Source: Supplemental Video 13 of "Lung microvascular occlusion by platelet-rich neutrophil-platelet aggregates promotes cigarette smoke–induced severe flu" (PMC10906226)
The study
The authors expose male C57BL/6J mice to cigarette smoke or room air for 4 weeks, then give a mild intranasal dose of influenza A virus (A/PR/8/34 H1N1), and image the lung of live, anaesthetised, ventilated mice by two-photon intravital microscopy to study blood cells, blood flow and vessel leakage.

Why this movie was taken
It shows a room air plus flu mouse, the comparison for smoke plus flu, at day 4 after infection. Purple is injected FITC-dextran (70 kDa), a vascular dye marking the microcirculation; red is neutrophils (anti-Ly6G); green is platelets (anti-CD49b). All are pseudocolours. Unlabelled erythrocytes appear as dark cells within the dye. Alveolar air spaces without dye appear black; dye inside an air space is read as leakage, and microvessels lacking dye as lacking blood flow. Single panel, one 2D field; printed clock from 0.00 to 9.86 s, 19 frames, about 0.55 s apart. The bar is unlabelled: probably 50 µm if this is the full field (about 256 µm wide), but 20 µm if it is a magnified view.

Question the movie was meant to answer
Is blood moving through the microvessels around the alveoli, and is vascular dye present in the air spaces?

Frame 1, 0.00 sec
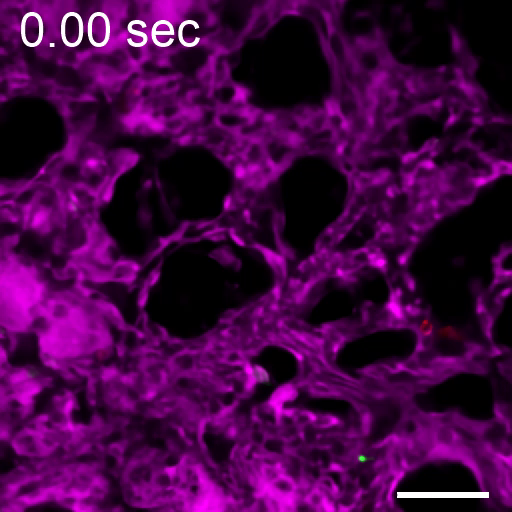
The lung's gas exchanger is a sheet of capillaries wrapped around air-filled alveoli, where blood and air are separated by thin endothelium and epithelium. Blood normally crosses this mesh within seconds, and the intact barrier keeps most 70 kDa dextran in the plasma. Influenza infects the epithelium and draws in leukocytes, so it can damage the barrier or obstruct capillaries. The movie tests both possibilities on day 4 without smoke exposure.

The microcirculation here is extensively filled: dextran outlines a nearly continuous mesh, so plasma has reached most septa. Small dark gaps in the dye are probably erythrocytes, and parallel streaks between alveoli may be cells smeared by flow during scanning, but one frame cannot prove movement. Most air spaces are dark, arguing against widespread leakage. The broad dye-rich areas at one edge could be larger vessels or leaked dye; the dark, cell-sized spots in one favour a vessel.

Anti-Ly6G rims one neutrophil in the septum beside a large air space, with a fainter signal next to it. One compact CD49b-positive spot fits a single platelet, and no large neutrophil–platelet aggregate is visible. A 50 µm bar would make that neutrophil about 7–8 µm wide, a plausible size, whereas 20 µm would make it too small.

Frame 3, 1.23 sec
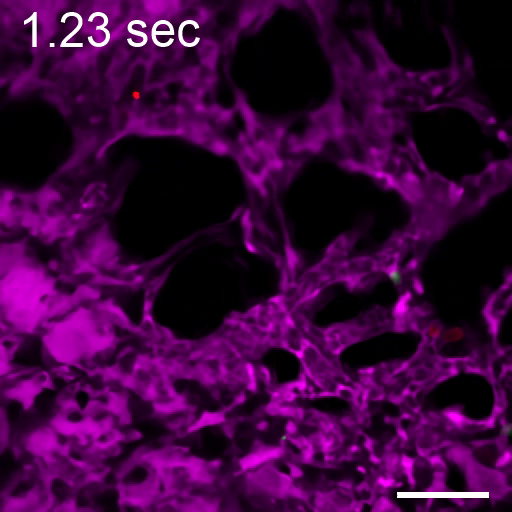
The ventilated lung is changing position or volume under the objective, while its septa stay filled with plasma. The central air space broadens, two air spaces to its left merge into one outline as their thin partition leaves view, and another opens nearby. Alveoli do not fuse in a second, so inflation or a shift in depth is bringing a different slice into view.

The dark gaps in the dye rearrange, as expected if erythrocytes are moving, but the changing slice prevents a flow measurement. The earlier parallel streaks have given way to mesh, so tissue motion could explain them as well as flow. The air spaces remain dark, with no sign of gross leakage.

The neighbouring Ly6G signals keep their place beside the large air space, and the second now has a cell-like outline, suggesting two neutrophils held in the septum at least briefly. The original CD49b spot is gone by 0.69 s, through flow or loss of focus; another strengthens in a septum nearby, probably a platelet entering focus or pausing.

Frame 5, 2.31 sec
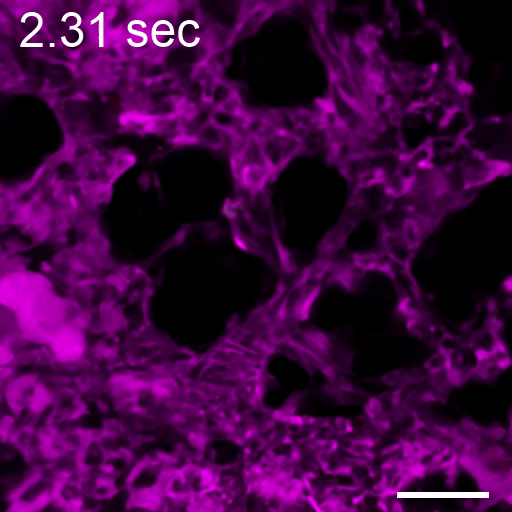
The ventilated lung is still moving through the imaging plane, while plasma continues to fill its capillaries. Between the two left air spaces, the septum drops out at 1.77 s and partly returns by 2.31 s, along with another partition in the upper space. Two slit-like air spaces to the right now join in outline, while one farther up gives way to capillary mesh, probably an alveolar wall seen face-on. Some dark centres in that mesh may be tissue posts between capillaries, so not every gap need be an erythrocyte.

Fine streaks now lie below the left air spaces and beside the upper one, at different angles, while nearby alveolar edges stay fairly sharp. That modestly favours moving erythrocytes over whole-tissue motion.

The air spaces remain dark. The paired Ly6G signals fade and a faint CD49b signal appears only at 1.77 s; defocus or cell movement could explain either.

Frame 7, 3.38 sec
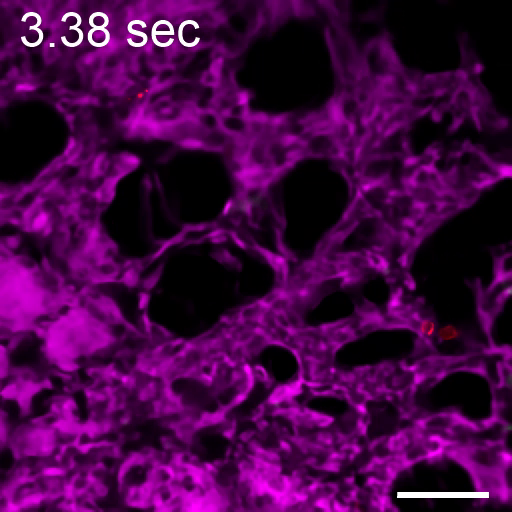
The two neutrophils beside the large air space return at almost the same place and spacing, faint at 2.84 s and distinct at 3.38 s, so their earlier fading was most likely loss of focus. Both are probably retained there for at least a few seconds, as marginated neutrophils often are in lung vessels (PMC12126238). Ly6G rims one and fills the other more evenly; this plane cannot show whether the second is still inside a vessel. A weak CD49b spot also returns where one lay at 0.69 to 1.23 s, probably a platelet held in the same septum. A small Ly6G spot farther up drifts with nearby alveolar edges, so it need not be crawling.

The lung has cycled back close to its first slice: septa return, already filled with dextran, and the merged slits separate. Below the central air spaces, however, cell-sized dark gaps now lie where parallel streaks ran at 0.00 s, although neighbouring septa repeat closely. A change at nearly the same depth points to moving erythrocytes there.

The clear air spaces stay dark. The left-hand region again appears as two smooth masses with few cell-sized gaps, so local leakage there remains possible.

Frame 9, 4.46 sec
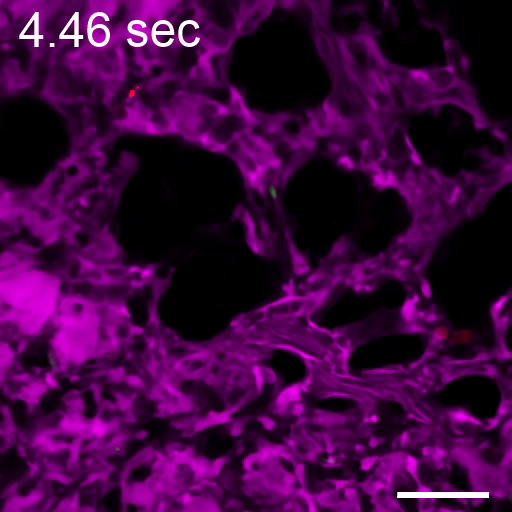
Blood is probably flowing through a small vessel below the central air spaces. From 3.92 s, fine streaks lie there between dye-rich borders, and by 4.46 s they fan out along a branching band. At 3.92 s the surrounding septa closely repeat their 0.69 s arrangement, yet this band held an irregular, cell-sized mesh then and holds streaks now. Its contents have therefore changed at nearly the same depth, as expected of erythrocytes passing and smeared during scanning. Neighbouring air-space edges stay sharp and the adjacent neutrophils are not drawn out.

The lung is again bringing another slice into view: the left partitions drop out in sequence, and the lobes of the upper right-hand slit rejoin while the lower slit stays separate. At this frame rate, faster breaths could look like a slow cycle.

The two neutrophils shift with the adjacent air-space edge and blur by 4.46 s, fitting retention and defocus. An elongated CD49b signal lies between the left and central alveoli in both frames, about where one lay at 1.77 s, so that platelet has probably been held there.

The clear air spaces remain dark. A cell-sized gap reappears in the lower left-hand mass, about where one lay at 0.00 s. It may be a held cell or wall fold, so it only weakly favours a vessel.

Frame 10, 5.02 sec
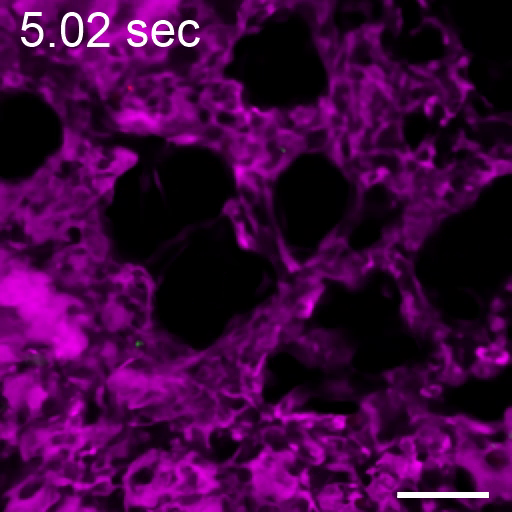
The lung moves to a different slice relative to the focal plane, carrying much of the probable flowing vessel out of view. It is nearly the slice seen at 2.31 s: the vessel's right-hand branches again give way to a joined, irregular air-space outline, while nearby alveoli move sideways by only a small fraction of their width. The lung is thus passing repeatedly through the same depths, and losing these branches says nothing about whether flow stopped.

A faint dextran haze lies between the joined air spaces, where the vessel had run. Its soft edges and sudden arrival fit a vessel or septum just out of focus better than leaked plasma; the large alveoli remain dark. Elsewhere, thin partitions partly return on the left, and ring-like capillary mesh replaces much of an air space at the upper right, again filled with dextran.

The paired neutrophils leave view with their septum, which does not show detachment. Small CD49b spots occupy new septa, and a faint, broader signal lies below the left-hand masses, near weak signals at 2.84 and 4.46 s. Those masses join into one outline, as they did at 2.31 s. The dark gap persists there, less sharply, so vessel versus leak stays unresolved.

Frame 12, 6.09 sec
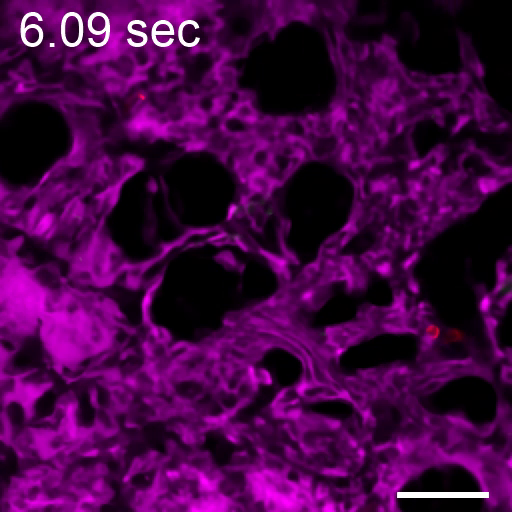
The lung swings back to nearly its 3.38 s slice, and streaks again fill the probable flowing vessel. By 6.09 s, fine, nearly parallel lines curve around the small alveolus below the central air spaces. At 3.38 s the same place held cell-sized dark gaps, although the surrounding septa match closely between the two times. Fixed capillary walls should look the same on each return, so erythrocytes, smeared now and resolved earlier, are the better explanation.

The haze between the joined air spaces resolves, from 5.55 s, into dextran-filled septa separating distinct alveoli, confirming tissue just out of focus rather than leaked plasma. A dye-filled tuft projecting into the lower-left alveolus is likewise probably a partition grazed by the slice; the other air spaces stay dark.

The paired neutrophils reappear beside the large air space, one ringed by Ly6G, so they have probably been retained for about six seconds. The smaller Ly6G spot shifts with its neighbouring alveolus, giving no evidence of crawling. At 5.55 s a dim, curved CD49b signal lies below the left-hand masses, longer than a single platelet, and by 6.09 s it is out of view. It could be a small aggregate, an NK cell or non-specific signal. One left-hand mass now looks finely mottled, perhaps blood in a vessel, but leakage there remains unresolved.

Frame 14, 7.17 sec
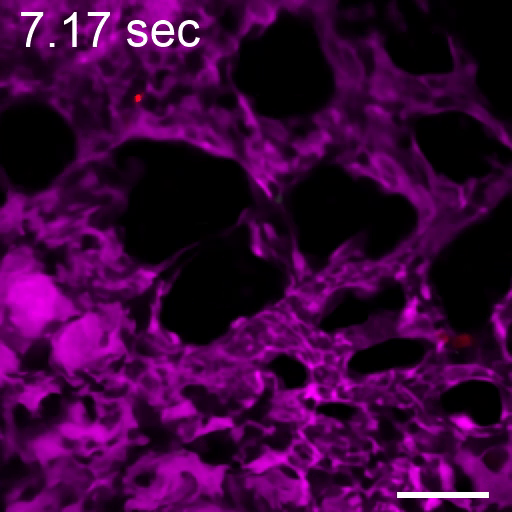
The ventilated lung swings to another depth or volume between 6.63 and 7.17 s, after its air spaces barely changed in the half second before. The partitions of the left air spaces drop out, the central alveolus gains a side lobe, and a new air space opens toward the upper right. The surrounding septa stay filled with dextran.

The probable flowing vessel still shows streaks fanning to the right at 6.63 s; by 7.17 s ring-like mesh with cell-sized gaps replaces them. The slice is changing, but similar slices held mesh at 0.69 s and streaks at 4.46 s, so depth alone does not set the pattern. Erythrocytes may simply be resolved here and smeared there, perhaps because their speed varies during the pulse or breath.

Both neutrophils are outlined by Ly6G at 6.63 s, then blur and shift with the neighbouring slit-like air space, consistent with retention. CD49b remains faint; a trace between the left and central alveoli lies near the signal at 1.77 and 4.46 s.

The left-hand masses now look smooth, rounded and close to the size of the smaller alveoli, with few erythrocyte-sized gaps. That makes locally dye-filled alveoli more plausible, although larger vessels cannot be excluded. The large air spaces remain dark, so any leakage is patchy.

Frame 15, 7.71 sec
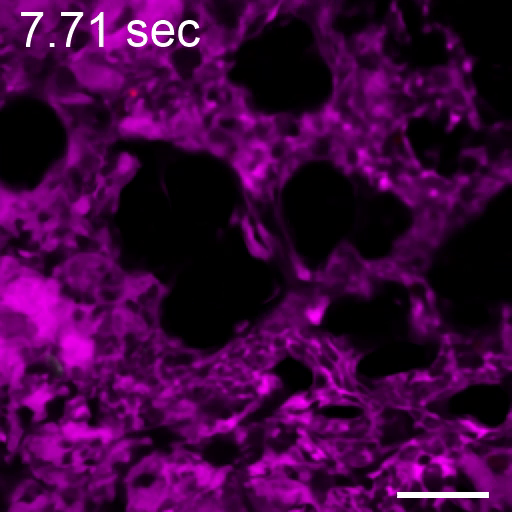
The lung keeps moving through the plane, and the probable flowing vessel shows streaks again on its right side. Where ring-like mesh lay at 7.17 s, nearly parallel dark and dextran-filled lines now sweep between the small alveolus and the slit-like air space, while cell-sized mesh remains to their left. Nearby air-space edges stay smooth, so smeared erythrocytes are a likely cause. The nearest earlier slice, at 1.77 s, matches this one only loosely, so here a change of depth, or stretched capillary walls seen side-on, could also contribute.

The two left air spaces merge again, and the hazy septum between the right-hand slits fades. At the upper right, mesh and bright spots replace much of two air spaces; this patterned dye fits capillaries in an alveolar wall, whereas leaked plasma should fill more evenly.

The left-hand masses lose their smooth, rounded outlines and one looks more compact, so the case for dye-filled alveoli is weaker but not excluded. A dim, curved CD49b signal lies below them again, near its place at 5.55 s, which favours something held there over a passing platelet. The paired neutrophils fade with the shift in slice, which does not show detachment.

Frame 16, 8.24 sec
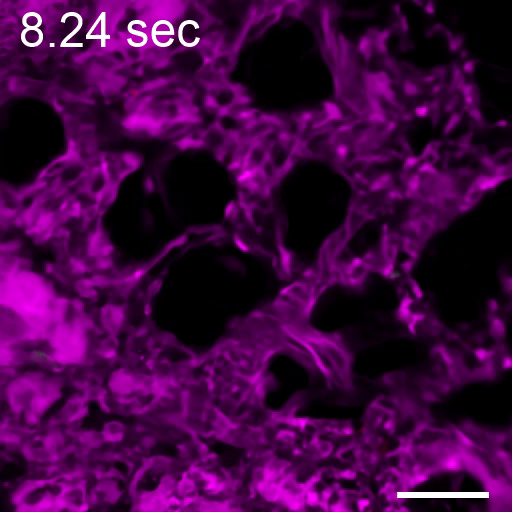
The ventilated lung returns to nearly the slice seen at 2.31 s, and the probable vessel again fills with streaks. These run clearly along the band below the central air spaces, but their fine pattern differs from 2.31 s while nearby septa largely repeat. That supports moving contents, most likely erythrocytes. Streaks also run beside the upper alveolus, where another small vessel or capillary walls seen side-on could explain them.

Tissue motion during the scan remains possible. The lower edges of the left-hand mass and of a slit-like air space are cut off flat, and the slit was cut at the same level at 2.31 and 5.02 s. This suggests that a rapid breath recurs at the same moment of the scan, making the apparent cycle slower than breathing.

The partitions between the left air spaces return, filled with dextran, capillary-rich tissue replaces the air space beside the central-right alveolus, and the clear air spaces stay dark. The left-hand masses join again, but the cut-off edge makes their shape unreliable for separating vessel from leak.

The paired neutrophils are out of view. Dim Ly6G signals near the slit's lower edge resemble those at 2.84 and 5.55 s, so other neutrophils may be held there. The curved CD49b signal below the left-hand masses is still present, faintly.

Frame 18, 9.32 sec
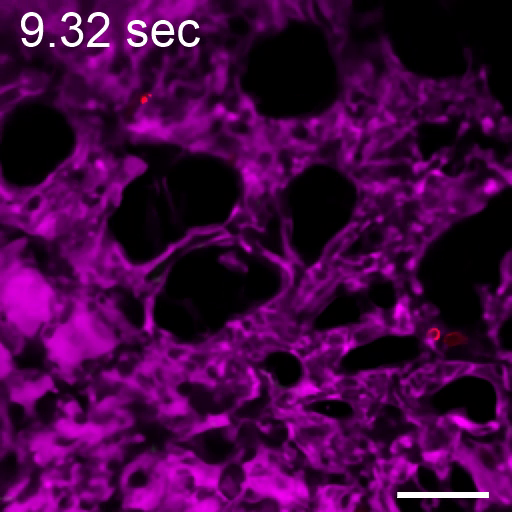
The two neutrophils beside the large air space have probably stayed there for the whole nine seconds so far. Their Ly6G signals return blurred at 8.78 s and sharpen at 9.32 s, still side by side, as the lung brings their septum back into focus. Both now show a Ly6G rim, and the second is elongated. It sits against dark space, so it could be in a capillary, the wall or the alveolus.

The curved CD49b signal below the left-hand masses becomes much brighter at 8.78 s, about where dimmer ones lay at 5.55, 7.71 and 8.24 s, and is out of view by 9.32 s. Its repeated return makes defocus of something held there more likely than passage. At roughly 18 µm long, if the bar is 50 µm, it is longer than one platelet: a small aggregate or a stretched cell is possible, since CD49b also marks NK cells.

The probable vessel's streaks at 8.78 s give way to cell-sized dark gaps at 9.32 s. Nearly the same slice held streaks at 6.63 s, so depth alone does not explain the change; erythrocytes resolved rather than smeared would. The left-hand masses separate into two, still undecided between vessel and leak. Septa remain dextran-filled and the clear alveoli, including one newly opened at the upper right, stay dark.

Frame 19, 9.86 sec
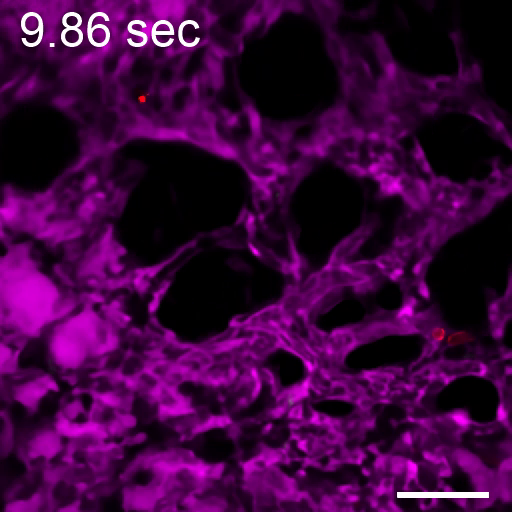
The lung shifts depth once more, and the branching, dextran-filled vessel between the central alveoli and the slit-like air spaces shows long internal lines along its branches. The surrounding septa closely repeat their 3.92 s arrangement, but the vessel's fine pattern does not. Stacked capillary walls should have repeated as the septa did, so moving erythrocytes are the best explanation. No cell can be followed from frame to frame, however, so direction and speed stay unknown.

An air space widens at the upper right and another opens beside the central alveolus. Both are dark, so the newly exposed slice also shows no gross leakage. The two left-hand masses persist, the lower one rounder and smoother, which keeps locally dye-filled alveoli possible alongside vessels.

Both neutrophils move slightly with the neighbouring air space, still about a cell's width apart, supporting retention to the end of the movie. The second remains elongated and rimmed by Ly6G; squeezing in a capillary, tissue motion or an oblique slice could explain that. CD49b gives only faint, isolated spots in this slice, with no large platelet aggregate.

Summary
Alveolar capillaries carry blood in a thin mesh around air, and their barrier must keep plasma out of the air spaces even when influenza draws in leukocytes. In this room air plus flu lung, 70 kDa dextran filled a nearly continuous capillary mesh from 0.00 to 9.86 s, so plasma reached most septa in view. The large alveoli stayed dark. Ventilation carried the lung through the same slices about every 2.9 s, probably a slowed picture of faster breathing, and returning septa already contained dextran. Each return gave a test of flow. Surrounding septa repeated closely, but the contents of a branching vessel below the central alveoli did not: streaks at 0.00 and 6.09 s, cell-sized gaps at 3.38 s in nearly the same slice. Erythrocytes passing through, sometimes smeared and sometimes resolved, explain this best. Two Ly6G-positive neutrophils probably stayed beside a large alveolus throughout, as marginated neutrophils often do in the lung (PMC12126238). Some CD49b signals were also probably held: one returned between the left and central alveoli (1.77, 3.92, 4.46 s, faintly 7.17 s), and a longer, curved one returned below the left-hand masses (5.55, 7.71, 8.24, 8.78 s).

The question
Blood is very likely moving through at least one microvessel. Microvessels were open to plasma, with dextran in the septa in every frame and no large dye-free vascular region identified. In slices that recurred, the vessel's fine pattern was renewed while its neighbours' was not (0.69 and 6.63 s; 3.38 and 6.09 s; 6.63 and 9.32 s). Small depth differences could add to this, no erythrocyte could be tracked, and speed and direction remain unknown; flow in every capillary is not shown. Leakage was not widespread: the well-resolved air spaces stayed dark at 0.00, 3.38, 6.09 and 9.86 s, including newly exposed ones. The two left-hand masses could be larger vessels or locally dye-filled alveoli. They are about as bright relative to the septa as the broad dye pools in another movie of this study (Supplemental Video 14), whose treatment I could not confirm; plasma in a vessel could look as bright. This single field includes no smoke-exposed lung for comparison.

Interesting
1. The vessel alternated between streaks and cell-sized gaps in nearly the same slice (streaks 0.00, 6.09, 6.63 s; gaps 3.38, 9.32 s). Erythrocyte speed may vary with the heartbeat or breath, or the scan may catch different phases. Confidence that contents moved is fairly high, but the cause is a guess. Line scans or fast imaging gated to breath and ECG would give speed and direction.

2. Two neutrophils remained side by side for about 10 s (0.00, 3.38, 6.09, 9.86 s) without an evident platelet cluster. They may be marginating or starting to leave the vessel; their compartment is unknown. Breath-gated z-stacks over minutes with an endothelial label would show whether they crawl, stay or emigrate.

3. The curved CD49b signal below the left-hand masses was brightest at 8.78 s and roughly 18 µm long if the bar is 50 µm. It could be a small platelet aggregate, an NK cell stretched in a vessel, or non-specific signal; confidence is low. CD41 with NK1.1 and an isotype control would separate these.

4. A small Ly6G spot between the upper-left alveoli was visible in most frames and brightest when the left air spaces opened (1.23, 3.92, 7.17, 9.86 s). It split into several dots at 3.38 s, and a dimmer Ly6G patch often lay about 10 µm away (0.69, 6.09, 9.32 s). It could be part of a deeper neutrophil, a retained fragment or antibody clump. Z-stacks with a cytoplasmic neutrophil reporter, nuclear dye and isotype control would distinguish them.

